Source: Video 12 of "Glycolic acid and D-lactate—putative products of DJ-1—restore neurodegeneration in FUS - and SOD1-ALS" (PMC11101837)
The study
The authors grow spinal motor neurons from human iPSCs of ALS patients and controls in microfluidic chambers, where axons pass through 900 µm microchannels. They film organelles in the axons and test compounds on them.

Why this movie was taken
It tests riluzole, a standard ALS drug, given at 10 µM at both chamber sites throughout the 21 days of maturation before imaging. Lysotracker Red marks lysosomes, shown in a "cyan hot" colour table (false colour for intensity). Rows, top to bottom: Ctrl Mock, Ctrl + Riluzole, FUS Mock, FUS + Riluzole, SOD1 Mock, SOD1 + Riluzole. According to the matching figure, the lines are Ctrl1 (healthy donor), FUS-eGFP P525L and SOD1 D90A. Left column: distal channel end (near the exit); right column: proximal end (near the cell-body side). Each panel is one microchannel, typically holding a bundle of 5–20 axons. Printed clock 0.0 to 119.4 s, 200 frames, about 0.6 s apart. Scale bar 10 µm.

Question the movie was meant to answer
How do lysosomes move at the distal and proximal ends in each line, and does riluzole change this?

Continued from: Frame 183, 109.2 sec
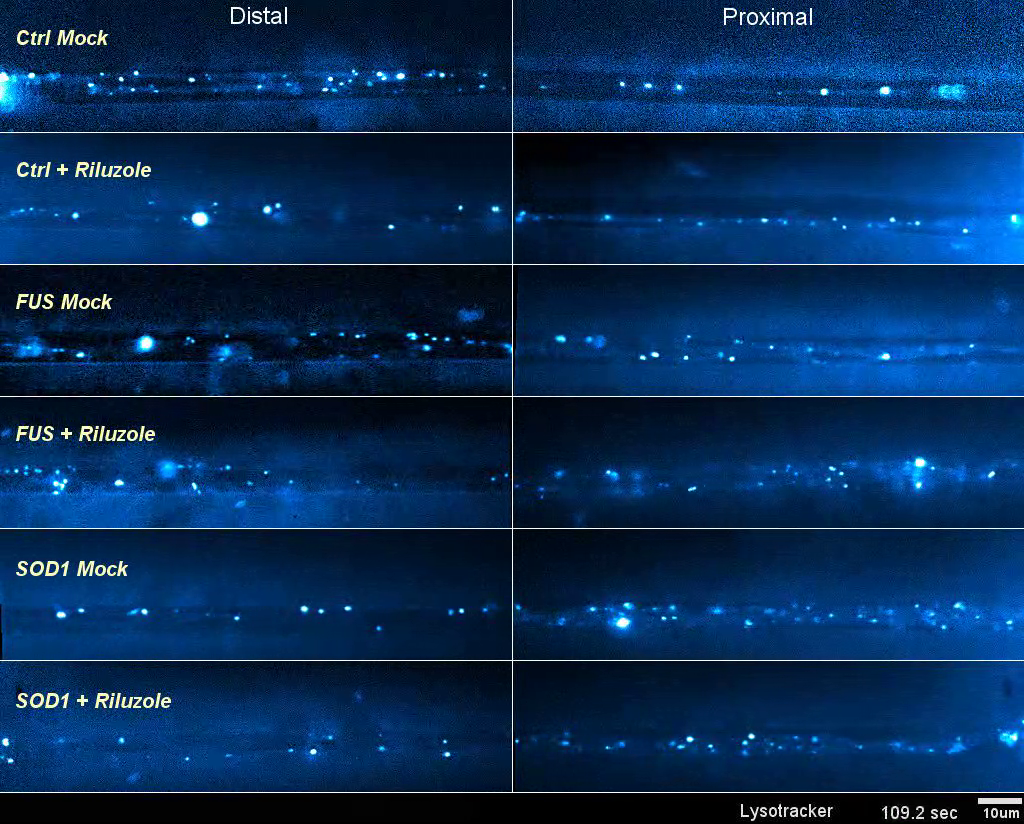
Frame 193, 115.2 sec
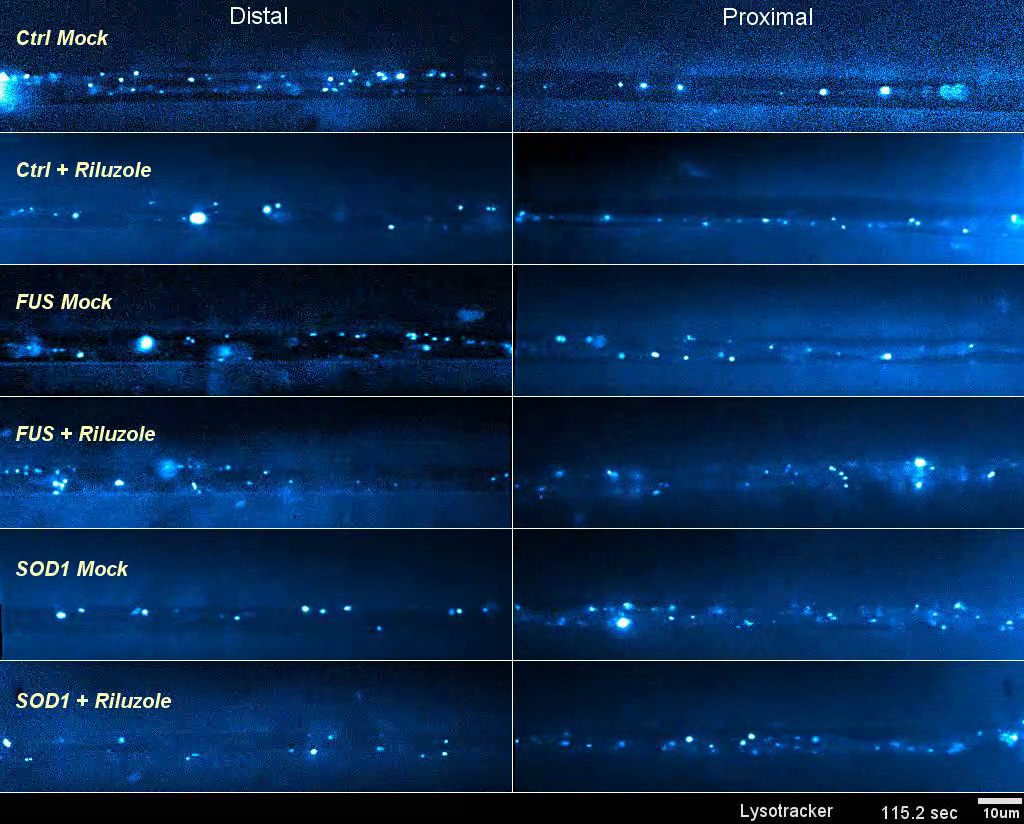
Riluzole-treated mutant axons sustain processive outward runs at both ends of the channel in different lines. In proximal FUS axons, the runner continues about 8 µm at 1.4 µm/s and reaches a group of dimmer organelles. In SOD1 distal axons, the outward lysosome covers about 9 µm at 1.5 µm/s. If the panels follow the channel layout, kinesin is the likely driver, so chronic riluzole has not disabled it in either mutant.

In untreated proximal FUS axons, the long runner goes about 5 µm further outward, leaving the lysosome it had passed in place. Distal FUS lysosomes remain nearly still with or without riluzole, so the contrast between ends persists.

Dynein is probably active in other treated axons: one lysosome moves about 4 µm somaward in proximal controls, and one moves the same way from the exit end of distal SOD1 axons. In treated control distal axons, the largest body becomes oval again with almost no net displacement, suggesting repeated tugging or overlapping organelles that part slightly and re-overlap. Untreated control and distal SOD1 axons mostly pause.

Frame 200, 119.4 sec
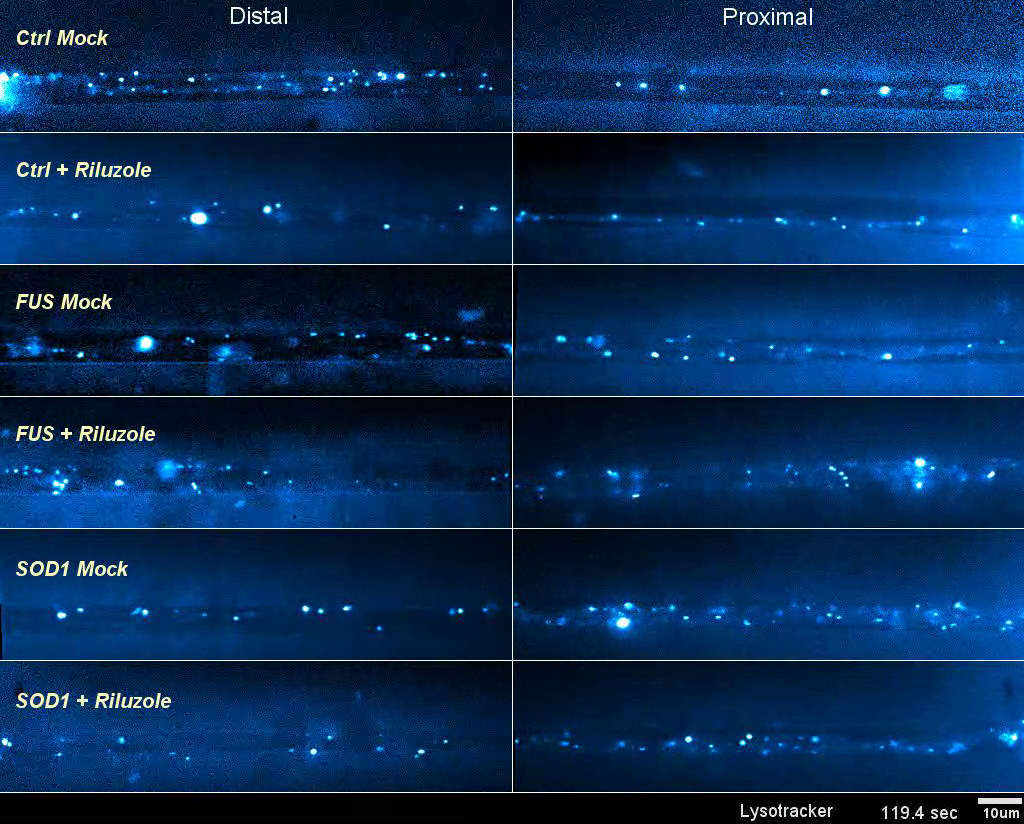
Motor-driven transport continues to the end of the movie in mutant axons at both drug conditions, although most lysosomes rest. In riluzole-treated proximal FUS axons, the outward runner goes nearly 5 µm further at about 1.1 µm/s, making its run at least 36 µm since 88 s and strengthening the case for processive kinesin, if the panels follow the channel layout. In untreated proximal FUS axons, the long runner adds about 3 µm; followed since the start, it has covered about 85 µm in two minutes at 0.7 µm/s. Another probably leaves its neighbour by about 4 µm.

Treated SOD1 distal axons carry one lysosome about 5-6 µm outward. Another travels about 7 µm somaward, so both motors seem active there. Treated proximal controls make somaward moves of 2-3 µm, while untreated controls and SOD1 distal axons mostly pause.

FUS distal lysosomes have stayed nearly still for two minutes with or without riluzole. The simplest reading is a local distal transport defect that chronic riluzole does not relieve, without broadly blocking transport elsewhere. Earlier work on FUS mutant axons in these chambers likewise found near-arrest distally and normal motility proximally (PMC5780468), but one channel per condition cannot establish a drug effect.

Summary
Motor axons bundled in each channel carry acidified, Lysotracker-positive organelles along microtubules. Kinesin probably drives the outward runs and dynein the somaward ones, if the panels follow the orientation used in earlier work with these chambers (PMC6233479). Most organelles rest at any moment, while a few run at about 0.7–3 µm/s. Neighbours move in opposite directions, and one treated proximal control lysosome reverses twice (0–20 s), which excludes drift or flow as the cause.

Single lysosomes cross most of a field. Proximal untreated controls send a small one about 90 µm outward past resting ones (21–109 s). Proximal untreated FUS axons carry one about 85 µm outward (0–119 s) and another at least 35 µm somaward (74–95 s). Treated proximal FUS axons carry one about 36 µm outward (88–119 s). Proximal untreated SOD1 axons carry one about 70 µm somaward (6–62 s), and treated SOD1 distal axons one nearly 110 µm somaward (18–68 s). Untreated control distal axons move one about 74 µm outward among many resting ones. FUS distal lysosomes hold nearly the same positions for two minutes, with or without riluzole, apart from shifts of 2–3 µm.

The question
The movie answers this partly. At the proximal end, all three lines support transport with or without riluzole, including crowded SOD1 axons. At the distal end, roughly 3–8% of organelle positions in control and SOD1 channels move faster than 0.3 µm/s, in both drug conditions, against essentially none in FUS. Riluzole does not change this: treated FUS distal lysosomes stay put throughout. Nor does the drug broadly block transport, as the treated proximal control (82–88 s), distal SOD1 and proximal FUS runs show. This agrees with earlier reports of distal lysosome arrest in FUS mutant axons (PMC5780468) and of normal lysosome motility in SOD1 mutant axons (PMC8997900). Subtle drug effects on speed or moving fraction need tracking across many channels, since there is one channel per condition.

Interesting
Long runs in proximal untreated controls are mostly outward, whereas those in treated controls are mostly somaward. Riluzole might shift the balance between motors, but untreated control channels in this study's other lysosome movies also differ in dominant direction, so channel-to-channel variation is the likelier explanation. Directional tracking in many blinded channels would test it.

Lysosomes repeatedly meet, overlap and separate without evident fusion, as in proximal untreated controls (45–53 s) and treated proximal FUS axons (5–18 s). They may occupy separate axons, or separate tracks within one. Passage is fairly certain in the clearest cases; its geometry is not. Sparse membrane labelling of single axons and two-colour lysosome labelling would distinguish these.

Large bodies change shape. The largest in treated control distal axons is oval at first, rounder for most of 54–93 s, oval from about 94 s and briefly round at 109 s, with little net travel. The largest in proximal untreated controls spreads along the axon from about 3 to 5 µm (96–108 s) while its neighbours stay sharp. Opposing motors may deform them, or packed organelles may slide apart; focus could contribute. The shape changes are fairly certain, the cause speculative. Super-resolution imaging of LAMP1, with acute dynein or kinesin inhibition, would help.

